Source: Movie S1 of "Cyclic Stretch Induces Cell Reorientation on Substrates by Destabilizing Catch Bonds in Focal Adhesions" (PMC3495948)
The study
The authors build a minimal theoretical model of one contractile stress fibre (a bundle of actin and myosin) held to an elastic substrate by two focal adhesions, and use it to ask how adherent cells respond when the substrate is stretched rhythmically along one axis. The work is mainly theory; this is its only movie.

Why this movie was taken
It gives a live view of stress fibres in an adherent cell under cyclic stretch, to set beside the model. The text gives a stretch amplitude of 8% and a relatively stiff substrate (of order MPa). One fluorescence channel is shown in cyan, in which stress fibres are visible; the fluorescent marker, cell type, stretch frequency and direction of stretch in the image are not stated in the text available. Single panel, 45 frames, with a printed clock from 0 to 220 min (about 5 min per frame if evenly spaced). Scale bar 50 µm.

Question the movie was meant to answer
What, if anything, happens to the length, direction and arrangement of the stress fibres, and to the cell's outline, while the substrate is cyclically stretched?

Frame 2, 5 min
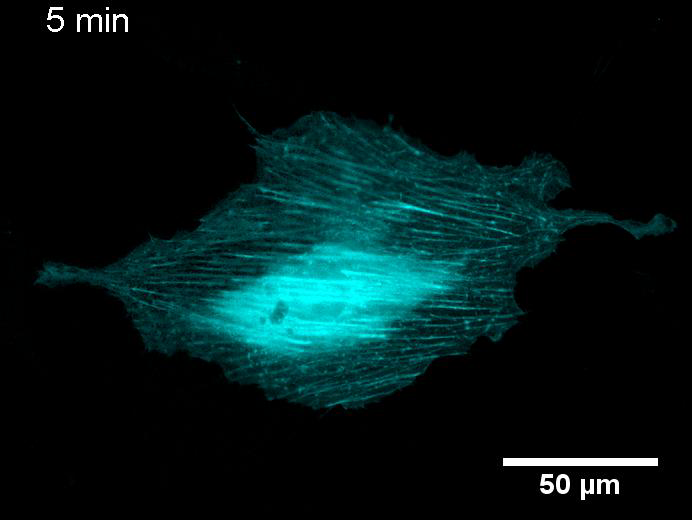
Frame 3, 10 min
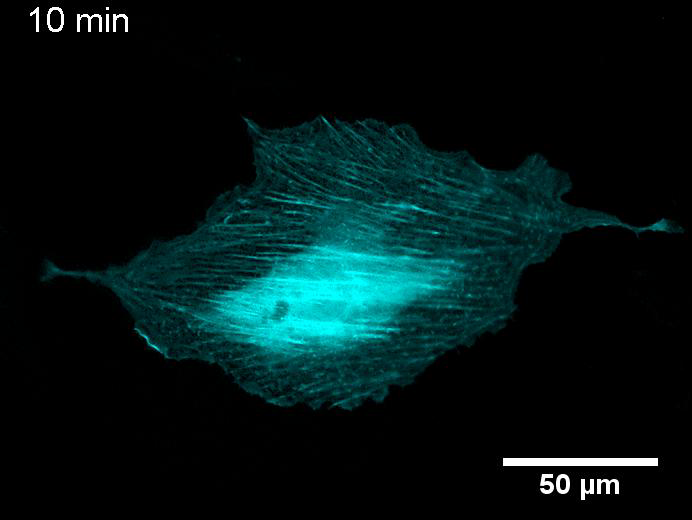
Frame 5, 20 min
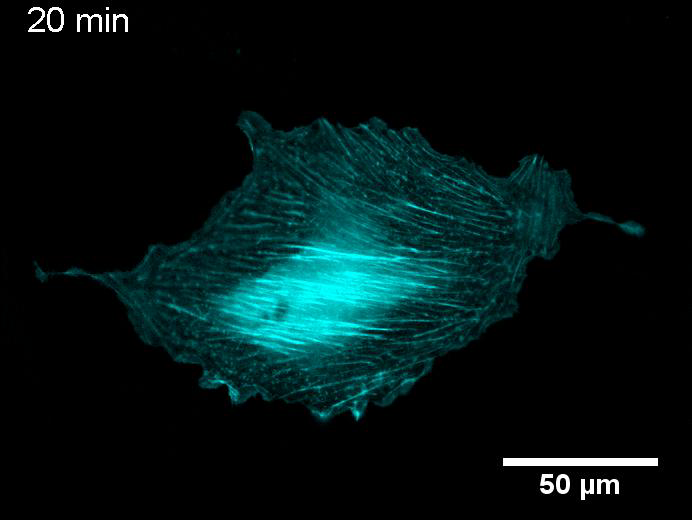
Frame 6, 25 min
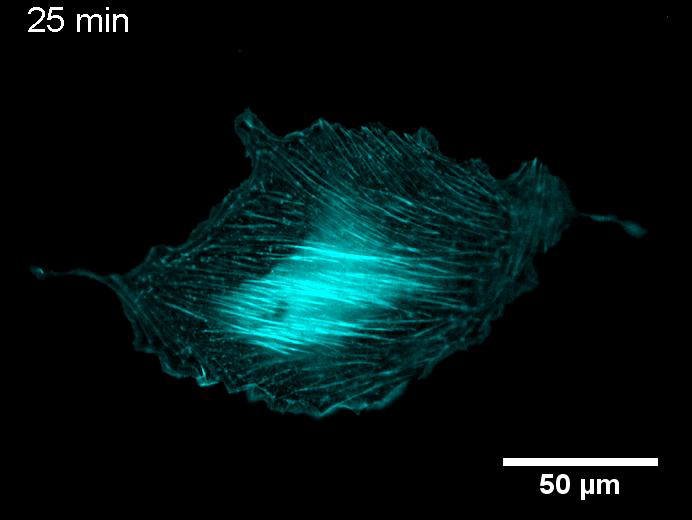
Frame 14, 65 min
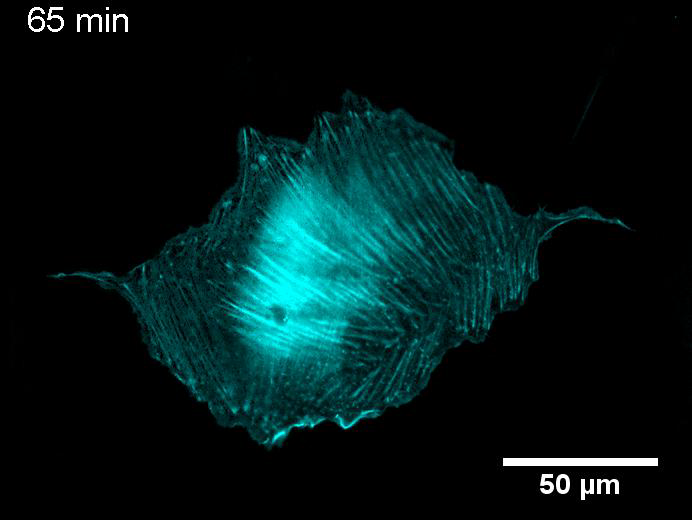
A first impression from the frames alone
The cell body reorients ahead of its fibres and in the opposite sense. Seen: the bright cell body, elongated obliquely at 25 min, becomes elongated nearly across the old axis by 50-65 min, while the bundles crossing it have tilted only about 30°, the other way. The kymograph shows its label extending steadily toward the upper flank from about 30 to 65 min, and a dark vacuole in it hardly moves. Established: nuclei are usually mechanically coupled to overlying actin bundles and tend to align with them. Inference: the cytoplasm or nucleus may be squeezed out sideways as the lengthwise bundles shorten, or follow the new peripheral fibres, or respond to stretch itself; any of these would make body shape an early predictor of final fibre direction. Out-of-focus label limits certainty.

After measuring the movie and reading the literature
Cell body reshapes before its own fibres turn
In one rhythmically stretched cell, the bright thick middle swung its long axis by about 50° in 40 minutes while the fibres crossing it tilted only about 19° the opposite way, because the bright region changed shape rather than turning as a solid object.

This is one cell in one movie, with no nuclear or volume marker and no unstretched control. Cause therefore cannot be tested.

A rhythmically pulled cell usually ends with its actin bundles across the pull. Here the bright thick middle gets there before the bundles crossing it, and by the other way round. Between 25 and 65 min its long axis goes from 25° to 75° while those bundles go from 169° to 150°. The swing appears in 12 of 12 blur and threshold settings and after thin fibres are removed. Half the turn is reached at 45 min by the body, 55 min by peripheral fibres and 85 min by fibres in the body. The outline lags, at 22° at 65 min.

'Reorients' is misleading. Rigid rotation is contradicted in 9 of 9 frames by both aspect ratio and fibre sense, and a dark vacuole hardly moves. The body loses length first, at nearly constant width, then its bright area spreads crosswise.

I tested whether one squeeze explains body and fibres together. It does partly. Fitted to the body axis from frame 3, it gives fibre angle within 5° in 5 of 9 frames, all before 50 min, and aspect ratio within 0.15 in only 4 of 9. The fit varies with the starting frame; fibres later turn far more than predicted; flank fibres exceed the prediction in 9 of 9 frames. The useful part is geometric: the body began tilted on one side of the shortening axis and the fibres on the other, so opposite senses need no opposing torques. The fibres must also remodel.

How the crosswise spread arises is open. Its edge rises 48 px while in-focus texture there moves 0-4 px, so either out-of-focus cytoplasm slides over the fibres or label is recruited. Affine tracking saw shortening but almost no crosswise stretch, which leans towards recruitment, though that tracking was weak. No nucleus could be recognised in this window, so nuclear coupling to overlying fibres is not challenged.

An early predictor is not supported: upper-flank fibres are ahead of the body in frames 6-8.

All six figures and both supplements of the source are theory; the passages read use the movie for fibre rotation, adhesion relocation and fusion. The nearest paper opened, PMC9802216, already separates reorientation by straining from rotation for whole cells. What remains new is the inner body against its own fibres, with opposite senses, in one cell. A volume dye and nuclear marker would decide it.

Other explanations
1. Label recruitment or local thickening at the upper flank plus loss at the right, without bulk flow (about 0.35). For: bright edge advances 48 px while local texture moves 0-4 px; affine tracking lacks crosswise extension; uniform squeeze fails at the flank in 9 of 9 frames. Against: nothing decisive.
2. Nucleus or body rotates as a unit (about 0.03). For: vacuole bearing from the centroid swings 207 -> 238°. Against: the vacuole is still and the centroid moves; aspect ratio and fibre sense wrong in 9 of 9.
3. Body follows newly turned flank/peripheral fibres (about 0.12). For: flank leads the body in frames 6-8. Against: opposite sense; flank at 151-124° when body is at 25-75°. Indirect following, with turned fibres making room, is not excluded.
4. Focus, threshold or display artefact (about 0.05). Against: 12 of 12 settings, fibre-free version, no link to focus. Out-of-focus light could still distort the shape.
5. Body shape as early PREDICTOR of final fibre direction: not supported. Flank fibres turn as early or earlier, n = 1.

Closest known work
NEAREST: PMC9802216 (passages opened). It separates a 'strain mode' (axis changes through morphology, no rotation) from a 'rotation mode' for whole cells, says both were observed in fibroblasts, and models rotation as dominant. Same: reorientation by shape change. Left as new: it concerns an inner bright body versus its own crossing fibres, with opposite senses and a 40 min lead, in one cell.
PMC7596055 (passages opened): A549 time constants, cell body / nucleus 58.7 / 99.2 min at 5% strain, 10.5 / 9.5 min at 15%. Compartments differ in pace, but angles are folded to 0-90° so sense is lost.
PMC3241701 (passages opened): actin turns hours before the cell outline. Agrees with this movie's outline (22° at 65 min); no inner body.
PMC4348627 (passages opened): nucleus follows cap fibres under strain; nucleus not visible here.
PMC3810461, PMC3675090, PMC3933569: titles and abstract openings only.

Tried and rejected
Rigid rotation rejected, 9 of 9 frames. Uniform squeeze of body, vacuole and all fibres: partly fails, so narrowed to the body, with fibre remodelling added. Affine optical flow: synthetic strain and rotation recovered, but on real frames correlation rose by 0.00-0.03 in most steps and it missed the visible fibre turn. Patch tracking passed a translation control but is weak for motion along fibres. Contrast stretching for a nuclear outline: a mottled oval only late, about frames 33-43. Searches for a nucleus or body leading the fibres found only lagging, concurrent or unrelated cases.

